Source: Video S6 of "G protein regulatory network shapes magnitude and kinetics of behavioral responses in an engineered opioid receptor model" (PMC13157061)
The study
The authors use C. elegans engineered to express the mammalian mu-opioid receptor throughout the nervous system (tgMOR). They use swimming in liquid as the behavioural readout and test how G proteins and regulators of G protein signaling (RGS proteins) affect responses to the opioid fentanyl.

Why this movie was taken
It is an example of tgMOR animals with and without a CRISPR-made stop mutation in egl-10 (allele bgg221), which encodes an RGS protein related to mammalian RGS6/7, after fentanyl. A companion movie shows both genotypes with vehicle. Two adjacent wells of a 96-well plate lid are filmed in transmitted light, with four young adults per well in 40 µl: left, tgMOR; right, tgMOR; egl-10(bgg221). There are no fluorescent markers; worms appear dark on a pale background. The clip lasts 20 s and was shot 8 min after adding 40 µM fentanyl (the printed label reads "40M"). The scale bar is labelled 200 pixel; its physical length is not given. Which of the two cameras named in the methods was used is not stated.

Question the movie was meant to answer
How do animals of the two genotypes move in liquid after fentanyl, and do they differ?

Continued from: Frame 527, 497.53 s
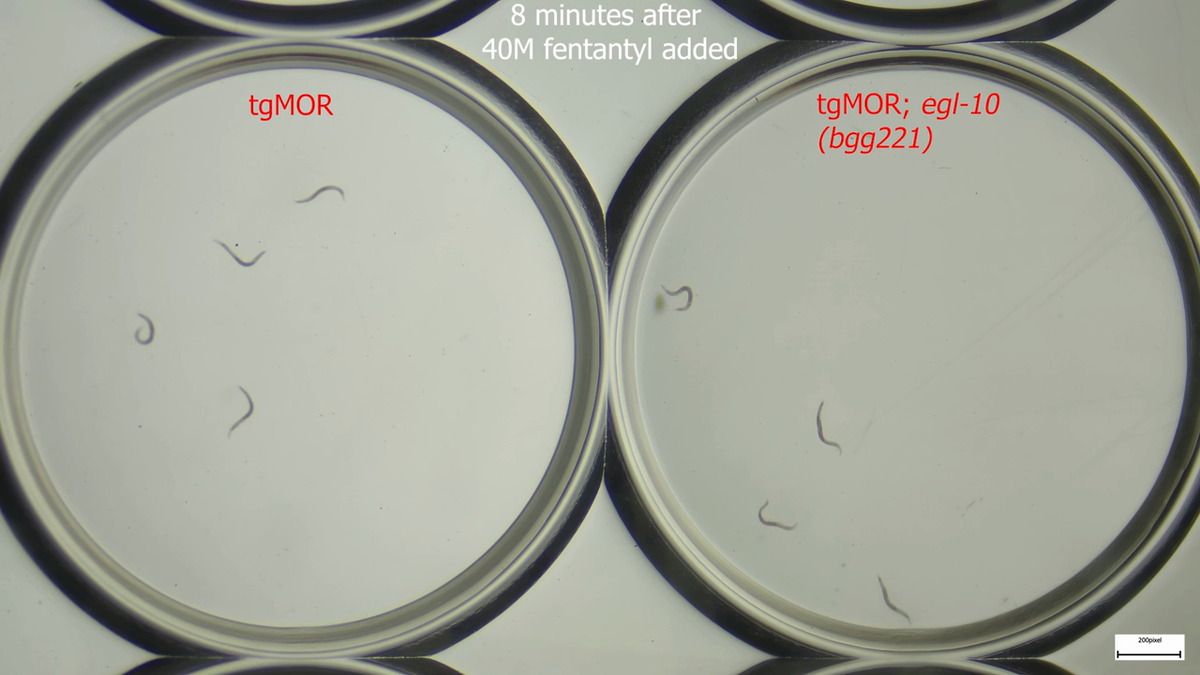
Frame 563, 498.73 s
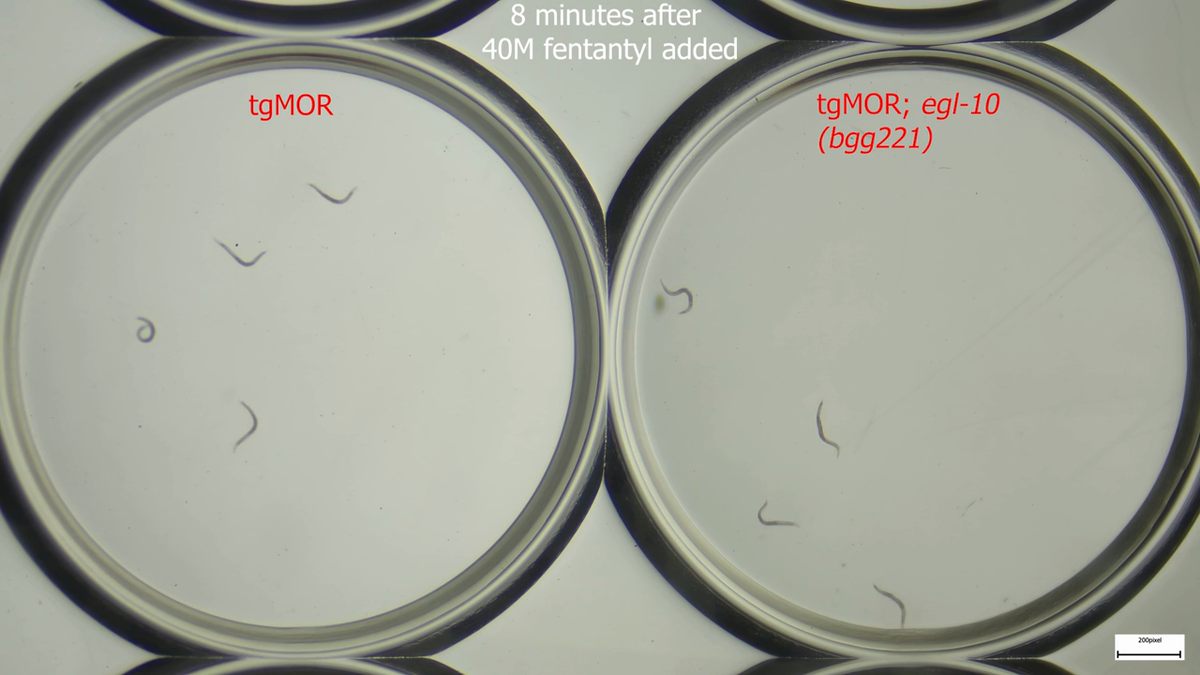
The leftmost tgMOR animal now holds its coil for the whole 1.2 s and tightens it slightly, although a near-straight phase was due around 498.4 s. This weakens my reading of a slow, one-sided rhythm with a 1.5–1.6 s period; its circuit more probably stalls for variable times, with contraction on one side unopposed. The lower animal repeats its C, opposite bend and S twice at about 0.6 s per cycle, and the uppermost keeps cycling in about 0.7 s. Fentanyl exposure at this stage is therefore compatible with a stable rhythm in some tgMOR animals while another stalls. The V's end settles back and it makes no stroke.

Among the egl-10 mutants, the rim animal makes mostly shallow bends, then a moderate arc by 498.73 s, so it can still recruit more muscle on occasion. The former ring's head end extends further and its old curl opens toward an S as the new bend moves back. The companion nearest the rim animal lowers its raised head end. The C keeps its head end turned to the new side and changes little. These ordered but slow bends never reach swimming speed, again consistent with weak motor drive, possibly through prolonged GOA-1 signalling.

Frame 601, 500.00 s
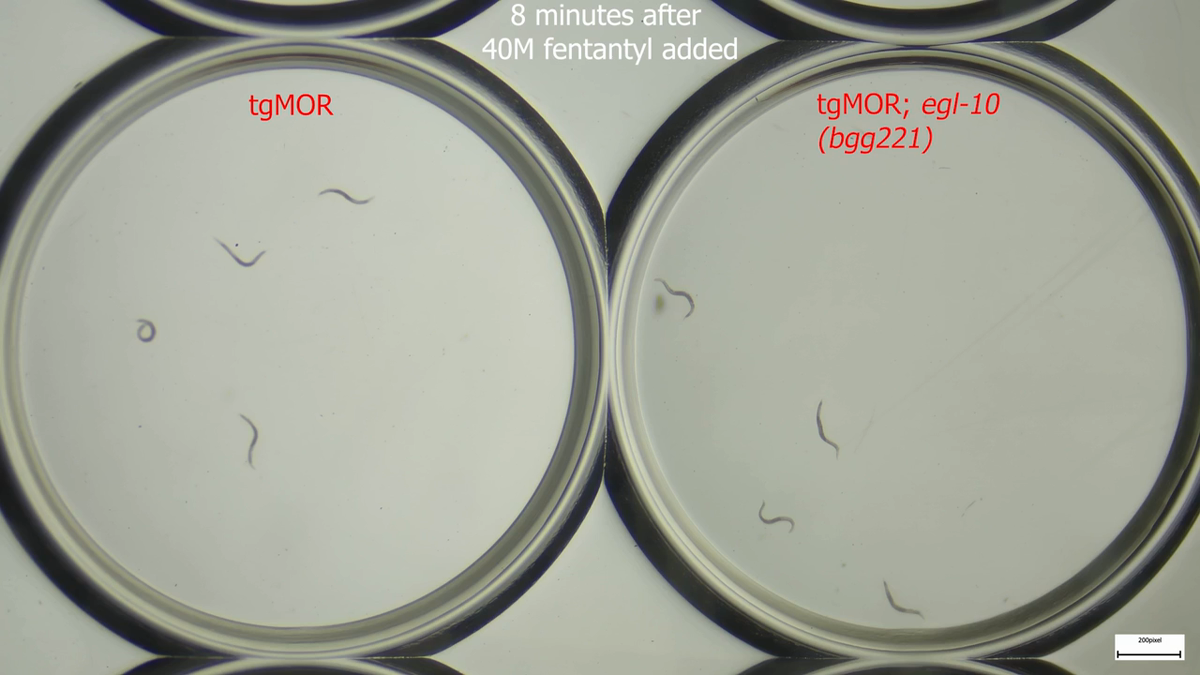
The tgMOR circuit can still keep a steady swim beat at the end of the clip, but not in every animal. The uppermost and lower animals each return to the same phase in about 0.6–0.7 s, alternating bends without slowing. The leftmost stays coiled throughout, and having closed its loop by 497.53 s it has now stalled for about 2.5 s, its longest hold. That strengthens variable stalling over a slow rhythm, probably from unopposed drive to one side. The V-shaped animal has made no stroke in 20 s, only a slight flexing of one end, whether from fentanyl or poor condition.

Among the egl-10 mutants, the rim animal alternates between moderate opposite curves, roughly one cycle in 0.8–0.9 s. Its nearest neighbour curls its head end the other way into an S, and the former ring extends further; the fourth barely changes. Over the clip the ring and the C each swung the head end to one side, back, and across again in roughly 12–15 s, about twenty times slower than a swim cycle. Contraction and side-switching thus survive in these mutants at a pace that cannot propel them, consistent with weak motor drive from prolonged GOA-1 signalling. All four mutants in the companion vehicle movie swim at some point, which favours a drug-dependent suppression, although more than four animals per genotype are needed.

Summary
Swimming requires alternating motor neuron excitation of dorsal and ventral body-wall muscle. The mu-opioid receptor probably acts through the Go protein GOA-1, which restrains acetylcholine release. EGL-10 restrains GOA-1 signalling (PMC2996360), so its loss should deepen fentanyl's suppression; no G-protein activity is visible here.

Three of four tgMOR animals swam. The uppermost kept cycles of about 0.7 s throughout. The lower animal swam forward, coiled around 482.6–483.4 s and came out on a new heading, reversed with slow tail-led bends from about 485.9 s, made a deep turn near 489.5–491 s, then swam forward at 0.6–0.67 s per cycle, ending over one body length from its start. The leftmost cycled more slowly, every 1.1–1.2 s at best, coiled repeatedly from 485.5 s and was still coiled at 500 s after a 2.5 s hold. The V-shaped animal made no stroke and only flexed one end slightly near 497 s.

Only one egl-10 mutant, nearest the lower rim, swam, at about 0.8–1 s per cycle; after 484 s its strokes were mostly shallow and one-sided, with its head toward the well wall. The ring and the C passed bends slowly rearward from the head end, the head swinging across and back over roughly 12–15 s. The fourth made small, slow head movements.

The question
The movie largely answers this. Under fentanyl, three of four tgMOR animals swim with strong alternating bends, interrupted by coils, turns or a reversal in two of them, whereas one of four egl-10 mutants swims and the others move about twenty times too slowly or hardly at all. The bend sequences between 480.6 and 482.0 s show the three-to-one split best. In the companion vehicle movie, all four animals of each genotype swim at some point, with cycles of about 0.6–0.7 s in both, although one mutant first holds a bent posture for about 4 s. The mutation's own sluggishness therefore does not explain the difference, and a heightened fentanyl response is the better reading. Four animals per well, 20 s, one inert tgMOR worm and no measurement of the same animals before drug limit this.

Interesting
1. The egl-10 ring and C do not just drift: alternate bends start at the head end and travel rearward over seconds. The rhythm may still run at about one-twentieth speed rather than being switched off, though slow head movements with passive relaxation behind them could look similar. I am confident of the movement, less of the cause. Imaging calcium in muscle on both sides, and reducing GOA-1 function, would show whether the pattern is active and whether speed returns.

2. The lower tgMOR animal's slow phase is a reversal followed by a deep turn, a sequence known from drug-free worms (PMC5030097); an egl-10 mutant in the vehicle movie also makes slow tail-led bends and a deep coil before swimming on. Counting bends alone would score this as drug-induced slowing. Tracking wave direction across many animals with and without fentanyl would separate manoeuvres from suppression.

3. The leftmost tgMOR animal bends deeply toward one side until about 493.2 s, then coils toward the other. Opposing drive may be missing or delayed and the favoured side may switch, or the animal may have rolled. Coils also occur in the vehicle movie, so a link to fentanyl is uncertain. Marking the ventral side and scoring coil number, side and duration with and without drug would test it.

